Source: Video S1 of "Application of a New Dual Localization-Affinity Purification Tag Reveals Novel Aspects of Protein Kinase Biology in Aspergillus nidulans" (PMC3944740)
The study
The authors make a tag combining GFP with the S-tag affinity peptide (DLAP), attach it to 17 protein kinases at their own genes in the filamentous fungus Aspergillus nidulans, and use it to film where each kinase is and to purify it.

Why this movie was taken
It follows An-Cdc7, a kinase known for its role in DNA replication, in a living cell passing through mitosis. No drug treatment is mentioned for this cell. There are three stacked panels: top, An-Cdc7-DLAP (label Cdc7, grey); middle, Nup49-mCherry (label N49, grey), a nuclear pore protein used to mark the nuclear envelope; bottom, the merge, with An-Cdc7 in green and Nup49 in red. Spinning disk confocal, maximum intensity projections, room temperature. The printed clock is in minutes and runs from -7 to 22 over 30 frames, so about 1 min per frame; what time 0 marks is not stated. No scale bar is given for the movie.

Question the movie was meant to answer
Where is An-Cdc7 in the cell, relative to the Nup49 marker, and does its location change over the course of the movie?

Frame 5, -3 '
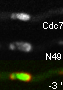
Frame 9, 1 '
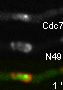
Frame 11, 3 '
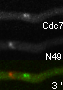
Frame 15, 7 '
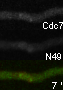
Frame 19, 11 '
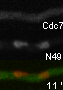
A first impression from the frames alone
A DNA-replication kinase sits at paired, spindle-pole-like foci during mitosis. Seen: when diffuse An-Cdc7 leaks out, one compact focus remains at 1 and 2, becomes two by 3, and the pair separates steadily to 6 while the rest of the kinase is dispersed. Known: Cdc7-family kinases are studied mainly as origin-firing enzymes on chromatin. Inference: duplication, separation and resistance to mixing fit spindle pole bodies better than free chromatin. A stable mitotic pool there would be unexpected and hints at a role outside replication. Clustered kinetochores are not excluded because neither structure is marked.

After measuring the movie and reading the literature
Replication kinase Cdc7 sits at spindle poles
When this fungal nucleus divides, most of the DNA-replication kinase Cdc7 spills out, but a small pool stays on a dot that becomes two and moves apart with the spindle poles; one movie cell shows this clearly, and the authors already reported it and showed with markers that the dots are spindle poles.

The test that decides between poles and kinetochores cannot be run on this movie, since neither is marked; that part rests on the paper's own figures, one example cell per test.

What the movie shows, in 1 of 1 nucleus, is clear. The bright nuclear An-Cdc7 collapses between clock 0 and 2 and the surrounding hypha brightens. One compact dot remains, then two, 3.3 pixels apart at clock 3 and 5.5, 7.4 and 10.0 at 4, 5 and 6. Each is at least 10.6 SD above the dispersed kinase, whereas the brightest of about 300 hyphal pixels elsewhere reaches at most 4.0 SD. The Nup49 panel has no dots from 4 to 7, so the pair is neither leakage between channels nor an envelope remnant. Weaker points: at clock 3 the simple detector sees one merged spot and only the fit separates two; at 7 the spots are faint and not compact. By 9 they are gone, so the pool is transient, not stable.

The source paper settles the identity. Figure 8A is this cell. In Figure 8B An-Cdc7 coincides with the pole protein GCP3. Figure S3A follows both through a mitosis, and Figure S3B shows Ndc80, a kinetochore protein, lying between the two Cdc7 peaks in metaphase. Under benomyl one dot persists through arrest, so attachment does not need microtubules. An-Prp4 and An-Cdk7, nuclear kinases with the same tag, show no mitotic dots, which argues against a tag effect.

The abstract, Results, Table 1 and the movie's own legend state the finding, and the authors call it unexpected and first for this family. They also suggest a role beyond replication, through cohesion or Polo kinase; that role, the docking partner and the cause of release are untested. The first reader's inference is therefore right, but it is the published conclusion, and the imaging controls it asked for exist. The mass spectrometry it asked for is ND in Table 1.

Elsewhere, budding yeast Cdc7-Dbf4 sits at kinetochores in telophase and G1 (PMC3679449) and restrains Polo in mitotic exit (PMC2682205); neither passage shows it at mitotic poles. The only remnant not in the text read is a hint that the dot shares its Cdc7 between poles; two measures agree only loosely, in one nucleus. Good biology, but nothing new.

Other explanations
1) Clustered kinetochores: this movie alone cannot exclude them; Fig S3B puts metaphase Ndc80 between the Cdc7 peaks (1 cell). About 0.04 for metaphase; the paper leaves contact in early and late mitosis open because kinetochores then cluster at SPBs. 2) Remnant of envelope or undispersed nucleus: no Nup49 blob at clock 4-7, GCP3 coincidence; <0.01. 3) Tag or channel artefact: the DLAP tag alone is diffuse (Fig 3A; its mitotic location is 'ND' in Table 1, a check, so it is not a full mitotic control); the equally tagged nuclear kinases An-Prp4 and An-Cdk7 show no foci in M (Fig 5B, 5C); about 0.01. 4) Build-up carried by microtubules: the focus survives benomyl (Fig 8C); <0.01.

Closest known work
PMC3944740 (opened): the source; same cell, same finding, same inference; nothing of the claim is left as new. PMC3679449 (opened, passages): budding yeast Cdc7-Dbf4 at kinetochores in telophase-G1; differs in structure and stage. PMC2682205 (opened, passages): budding yeast Cdc7-Dbf4 inhibits Polo in mitotic exit, with Polo itself at SPBs; same idea of a mitotic role, but the passages read do not show Cdc7 at poles. PMC2994640 (search opening only): Cdc7-Dbf4 on meiotic cohesin. The source also cites fission yeast partner Dfp1 at SPBs (cited work not opened).

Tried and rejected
Saturation, repeated frames, bleed-through and chance bright pixels do not explain the foci. Compact-spot fits at clock 7 failed in both versions, so that separation is not used. Clock 1 amplitude includes nucleoplasm. Conserved total signal was tested two ways and only weakly agrees. No movie replicate or length calibration is available.

